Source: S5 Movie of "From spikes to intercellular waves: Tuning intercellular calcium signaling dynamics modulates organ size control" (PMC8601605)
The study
The authors combine a computational model with live imaging of the wing imaginal disc, the larval tissue that becomes the adult wing. They ask how calcium activity in single cells relates to activity across the tissue, and what hormonal stimulation and gap junctions do in it.

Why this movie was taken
It belongs to a set of example movies of calcium activity in the disc, some of discs in culture (ex vivo) and some in vivo; this one is in vivo. Genotype nub-Gal4>UAS-GCaMP6f: the nubbin driver expresses the calcium sensor GCaMP6f in the pouch of the wing disc. Single greyscale panel; brighter means more GCaMP6f fluorescence, which rises with cytosolic calcium. No drug or added stimulus is stated. The printed clock runs from 00:00 to 20:00 min over 81 frames, so about 15 s apart if evenly spaced. Scale bar 100 µm. The larval age and mounting are not given for this movie.

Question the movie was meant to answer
Does calcium change in the wing disc inside the animal without added stimulation, and if so where, how far across the tissue, and for how long?

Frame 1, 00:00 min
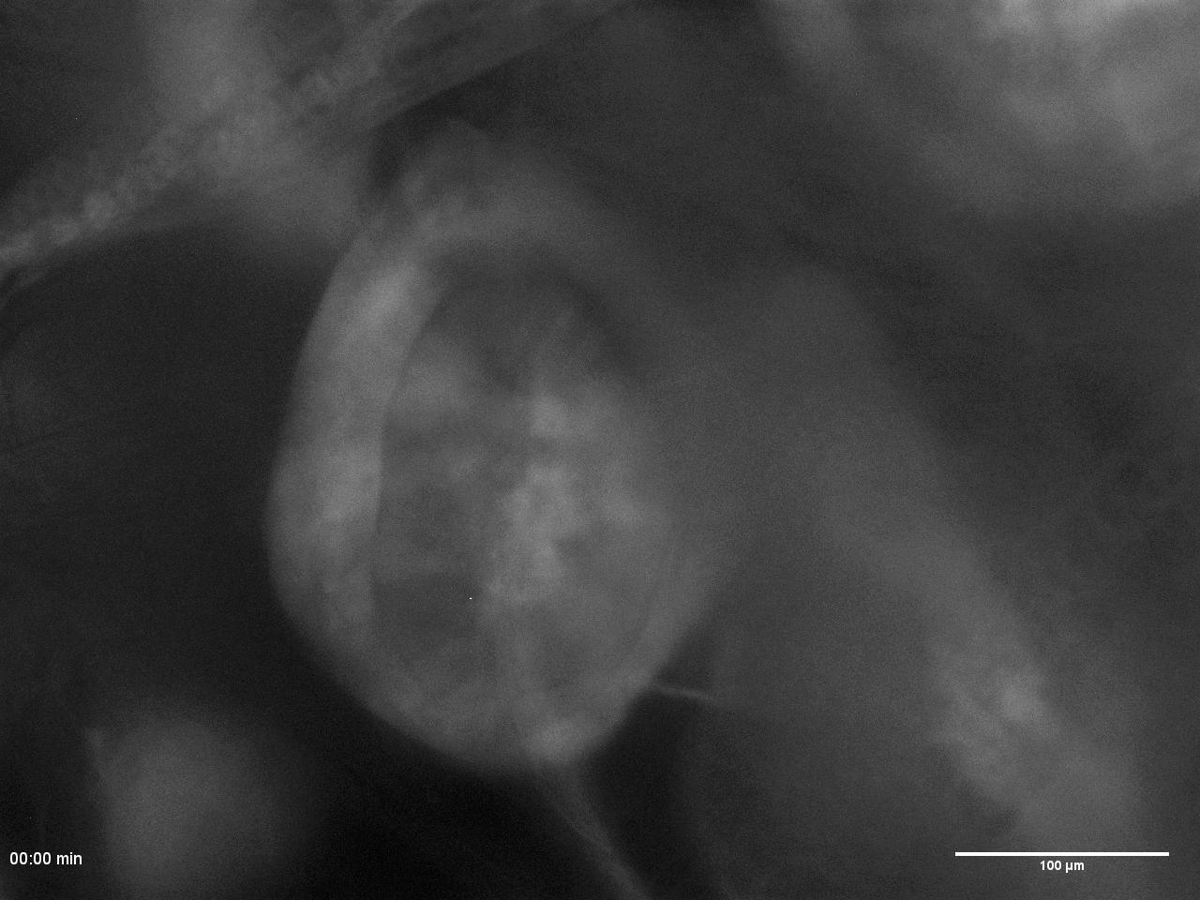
The wing disc is a folded sac of epithelium inside the larva. Its pouch, an oval sheet of tall, tightly packed columnar cells under a thin peripodial layer, will become the wing blade. From other work, these cells release calcium from the endoplasmic reticulum when phospholipase C makes IP3 and opens IP3 receptors, and the SERCA pump then refills the store. Innexin gap junctions let IP3 and calcium pass to neighbours, so one cell's release can stay local or recruit many. With GCaMP6f driven in the pouch by nubbin and no stimulus stated, the movie asks which of these happens in the animal, where the disc still sits in its own hemolymph and hormones.

At the start, the pouch cells show moderate, uneven GCaMP6f signal, with no sharp front or isolated flashing cell. An irregular patch of cells near the pouch middle is brighter, and so is a curved band along one flank, probably where the epithelium folds and more tissue lies in the light path. The central patch could be cells with raised calcium, or just more sensor or thickness; only a change over time can separate these. The hazy bodies outside are other larval tissues, probably autofluorescent or out of focus, and say little about pouch calcium.

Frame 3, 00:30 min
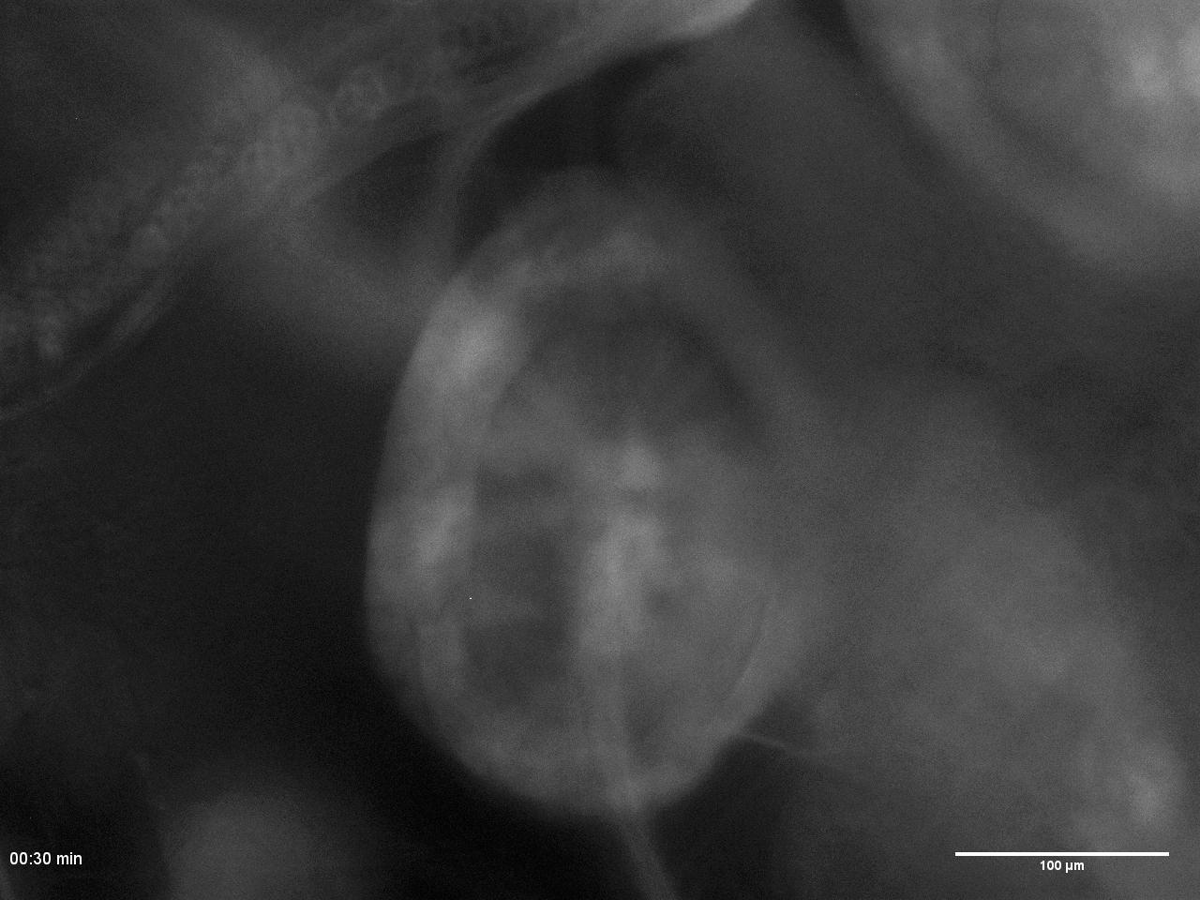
The larva is moving its organs around, while the pouch shows no clear calcium event. The disc is carried about 50 µm, mostly in the second 15 s, and neighbouring tissues shift with it, so the cause is probably body-wall contraction or gut movement displacing hemolymph. The pouch itself is not reshaping.

The bright flank cells and the central patch travel with the disc and keep roughly their relative positions, so no wave is sweeping through the junction-coupled sheet. The central patch does look narrower and smoother, and the pouch beside it darker. Some cells may have lowered their calcium there, but fine texture fades too, so a changed focal plane is the simpler explanation. The patch's 30 s persistence fits either sustained calcium or more sensor or tissue.

One correction: the body across from the pouch now shows a curved, layered outline with bright central areas, so it may be another sensor-expressing disc rather than merely autofluorescent tissue.

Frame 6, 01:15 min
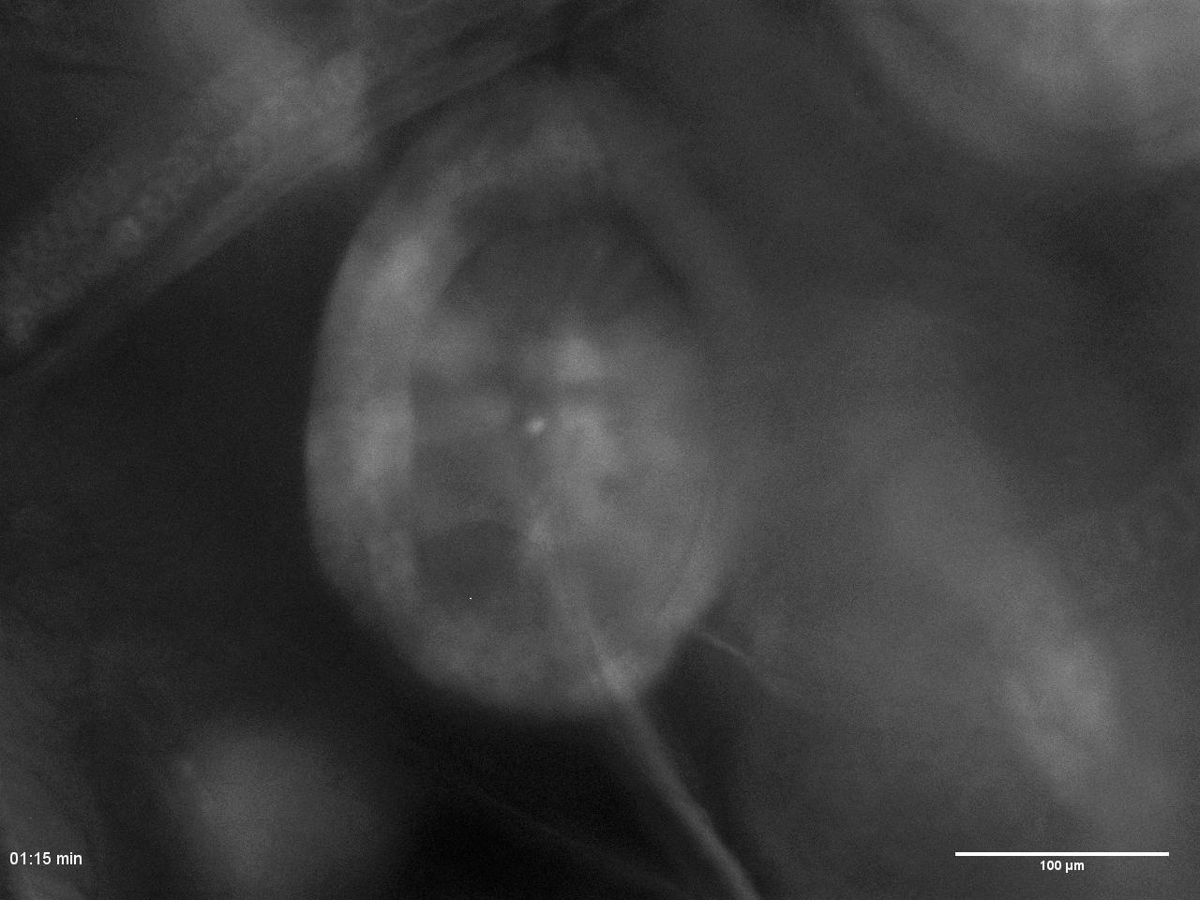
A single pouch cell, or a group of a few, has probably just raised its calcium. At 01:15 a compact spot about 6 µm across at half its height, and roughly 50% brighter than its surroundings, appears beside the central patch, where none was visible 15 s earlier. At 00:45 the disc lay about 27 µm away and the same site showed no spot although the surrounding pattern was just as recognisable. That counts only weakly against movement into focus, so a bright particle or a slightly different tilt remains possible. A local spike would mean that IP3-triggered release began in one place and, so far, has not recruited the gap-junction-coupled neighbours, which show no ring or front. Its fading in the coming frames would support this.

The larva meanwhile rocks the disc back and forth by roughly 30–60 µm. The central patch looks narrow and smooth at 00:30 and 01:00, but more mottled at 00:45 and dimmer at 01:15, so its appearance largely follows disc position. This strengthens the view that its earlier narrowing came from focus or tilt rather than falling calcium.

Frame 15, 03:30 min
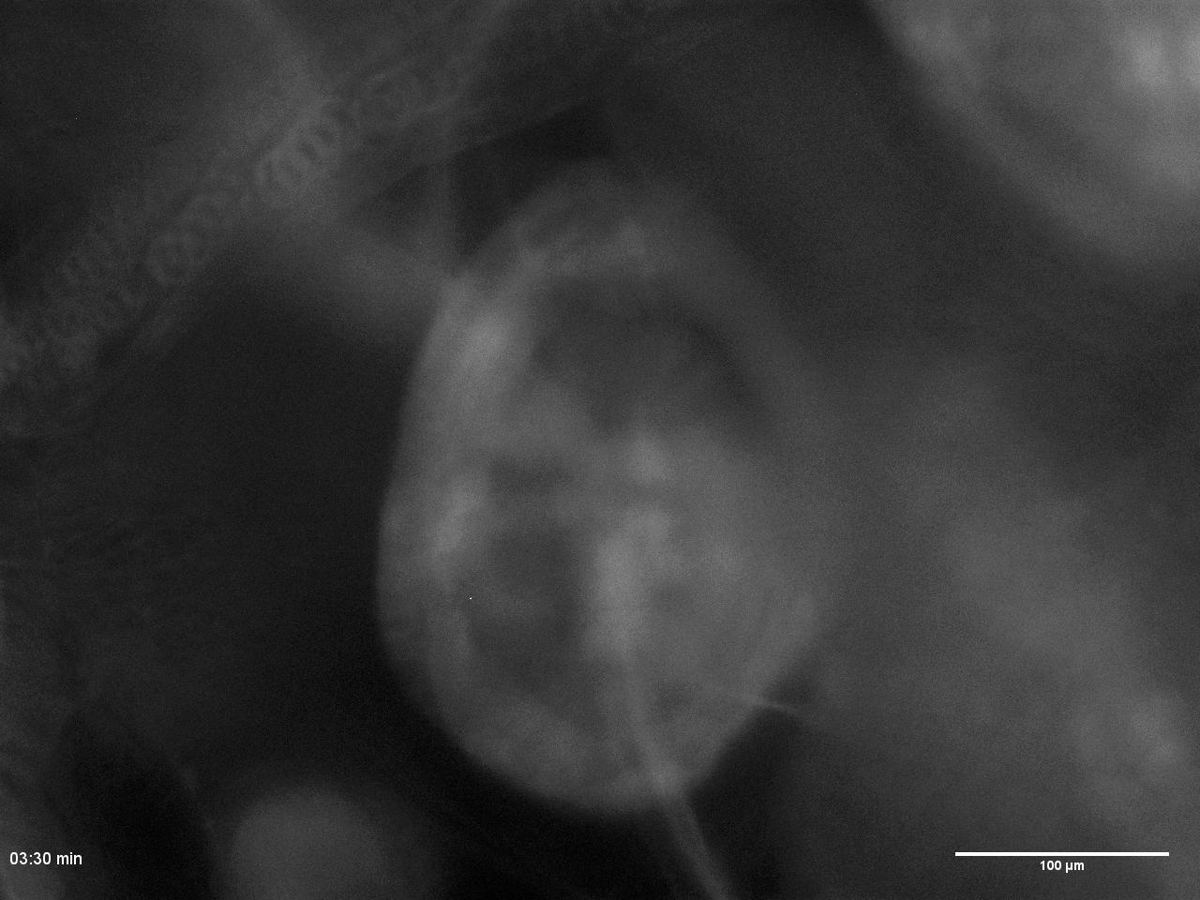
The local calcium rise ran its course as a brief spike and did not spread. At 01:30 the spot is a little wider, about 8 µm at half its height, and more than twice as bright as its surroundings; by 01:45 it is gone. The signal therefore lasted between 15 and 45 s, with most of its rise and all of its fall inside 15 s steps. The spot kept its place among the pouch cells to within about 1 µm while the disc moved 15 µm between 01:15 and 01:30, so it belongs to the tissue. Its loss at 01:45 coincides with a 67 µm swing of the disc, but it is still absent at 02:30, when the disc is back within 6 µm of its 01:30 position. That makes a focus change or fixed bright particle unlikely and a calcium spike in one or a few cells the better reading.

No ring or front of raised GCaMP6f signal follows in the neighbours. Probably too little IP3 crossed the gap junctions, or the neighbours held too little of their own, to open their receptors. High calcium closing the IP3 receptors, and SERCA refilling the store, would explain the rapid fall.

The central patch persists, with an outline that still changes as the larva shifts the disc, so it gives no clear calcium event.

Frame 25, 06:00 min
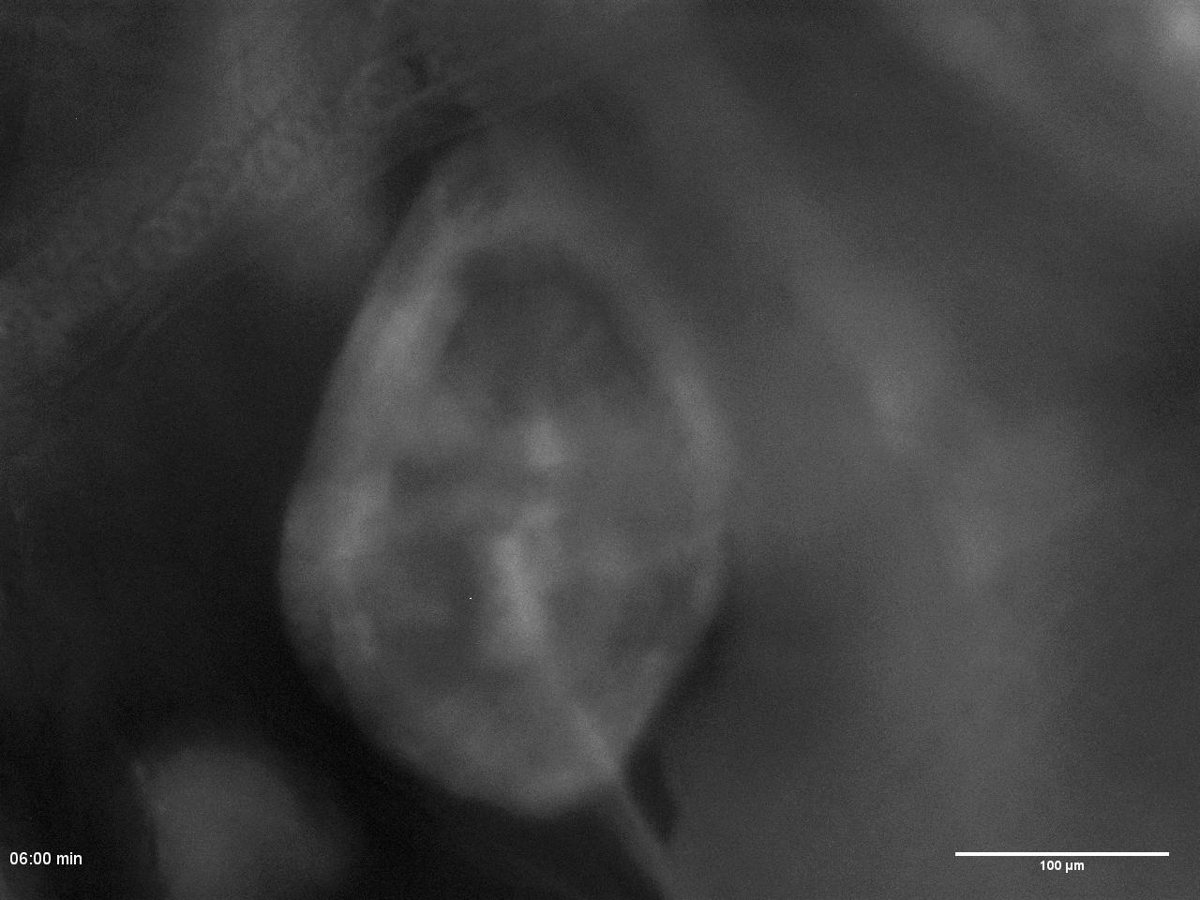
The pouch cells show no new calcium spike in these two and a half minutes, and no wave crosses the sheet. The earlier spike site does not visibly fire again, although an event shorter than the gaps between the frames could be missed.

The central patch keeps the same layout, a small bright group of cells above a longer strip with darker pouch on either side. At 05:15 the strip narrows and brightens, but the flank brightens with it, and by 05:30 both look much as they did at 04:00. Shared, reversible change as the disc moves fits tilt or focus better than calcium release. By 06:00 the larva has carried the disc roughly 45 µm from its 03:30 position and probably rolled it, since the opposite flank now shows a clear rim.

A pattern this stable over six minutes probably reflects uneven sensor level or tissue thickness, though steadily raised calcium remains possible. Resting cells apparently keep release below the threshold for recruiting their gap-junction-coupled neighbours.

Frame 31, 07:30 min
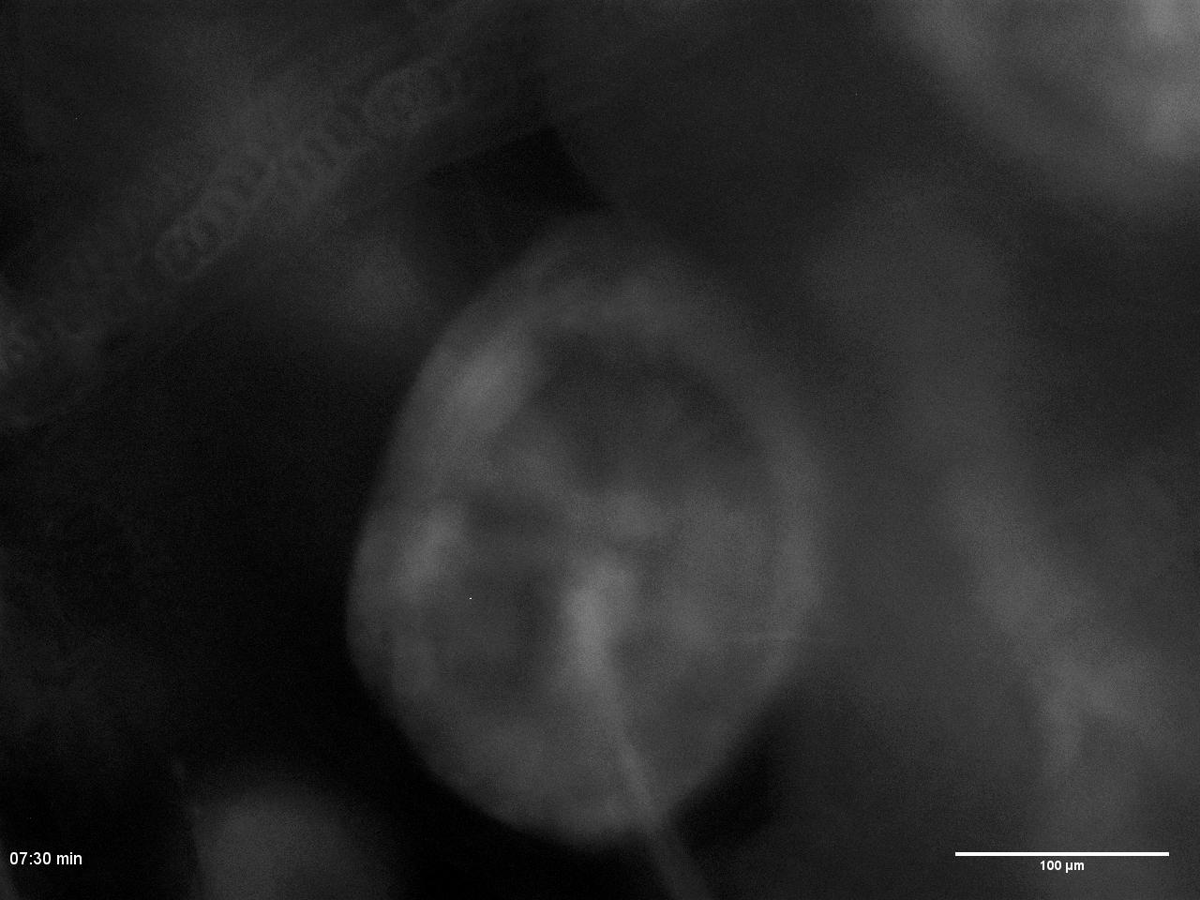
The pouch cells again produce no clear spike and no wave, so calcium release still looks confined to rare, local events. The one candidate is the flank opposite the long bright band: an arc of tissue roughly 65 µm long, already visible as a rim at 06:00, brightens through 06:15–06:30 and fades by 06:45. Cells there may have briefly raised calcium together, through IP3 shared across gap junctions. However, no front enters the pouch, and the fading coincides with a displacement of about 40 µm, so a changing fold or tilt explains it at least as well.

The larva keeps rocking the disc, which looks rounder by 07:30, probably because it has tilted rather than because its cells reshaped. At 07:15 the central patch sharpens briefly into mottled, cell-scale grains, then blurs again. This makes thickness alone less likely: neighbouring cells probably differ in sensor level or resting calcium. The overall dimming by 07:30 also affects surrounding tissue, so it does not show calcium falling in the pouch.

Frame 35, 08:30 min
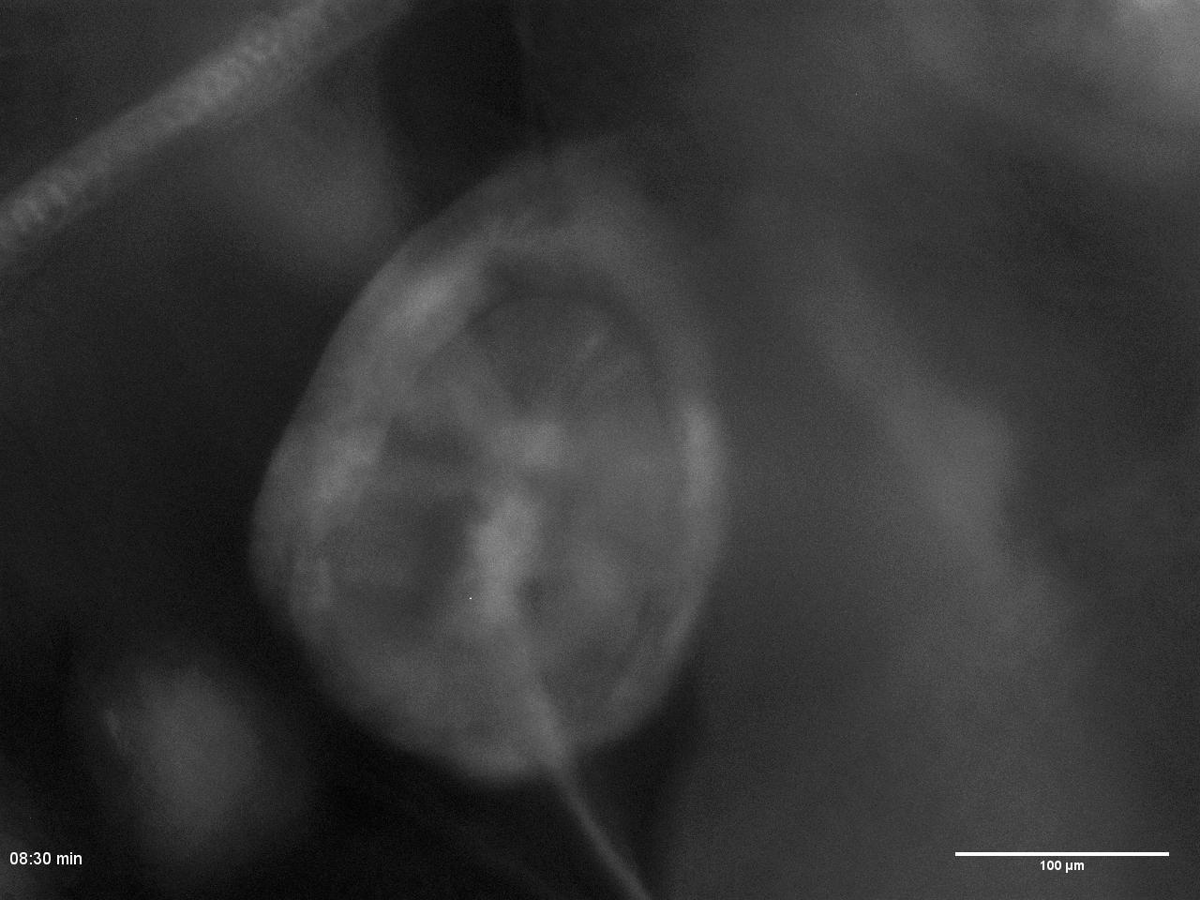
The pouch cells show no clear calcium spike or travelling wave in this minute. The larva holds the disc fairly still until 08:15, then carries it about 50 µm by 08:30. In that last step an arc roughly 45 µm long brightens on the flank opposite the long bright band. Cells there could have released calcium together, but a similar arc at 06:15–06:30 also changed as the disc moved. Its return with another displacement favours a fold turning into view, and fading while the disc stays put would be better evidence for calcium.

The central patch becomes grainy at 07:45–08:00 while a thin strand beside it blurs; by 08:30 the strand is sharper and the patch smoother, so the two probably lie at different depths. The strand continues past the disc edge, so it is probably a tracheal branch or nerve. Part of the "longer strip" described earlier may therefore be this strand rather than pouch cells.

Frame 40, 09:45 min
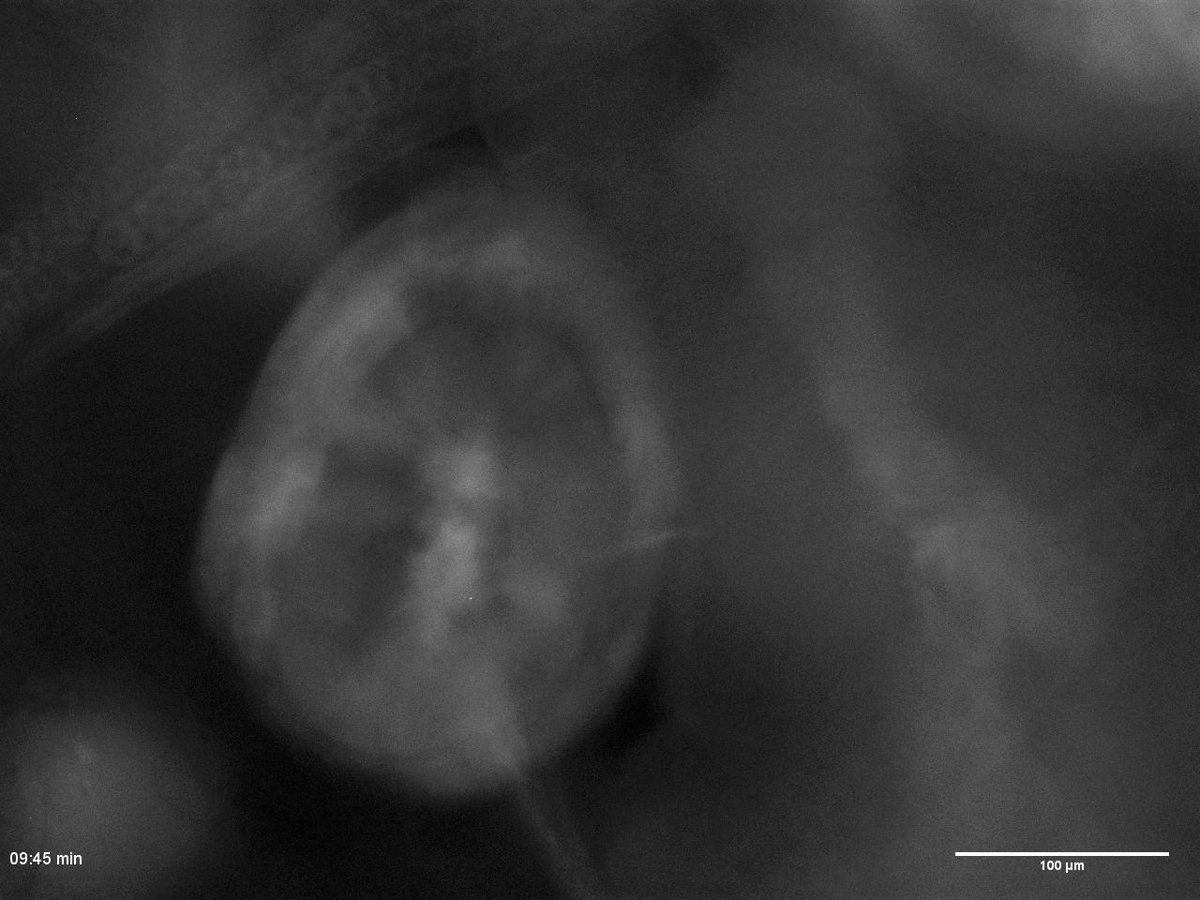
The pouch cells still produce no spike like the one at 01:15–01:30, and no wave crosses the sheet, so their calcium release apparently remains below what would recruit gap-junction-coupled neighbours.

The flank arc of 08:30 fades by 08:45 as the disc shifts, and part of it brightens again at 09:00 when the disc swings back. Brightness that follows position this closely favours a fold turning into view over calcium release. A smaller group of cells beside the lower central patch looks more distinct at 08:45–09:15, blurs at 09:30 together with the central patch, and is clearer again at 09:45; it too probably follows focus.

Both parts of the central patch remain bright and grainy while the strand blurs, so, correcting my earlier suggestion, most of the lower part probably belongs to pouch cells. Their stable pattern again suggests uneven sensor level or resting calcium. The fine fibre now crossing the opposite flank comes and goes with disc movement and is probably a tracheal twig or nerve.

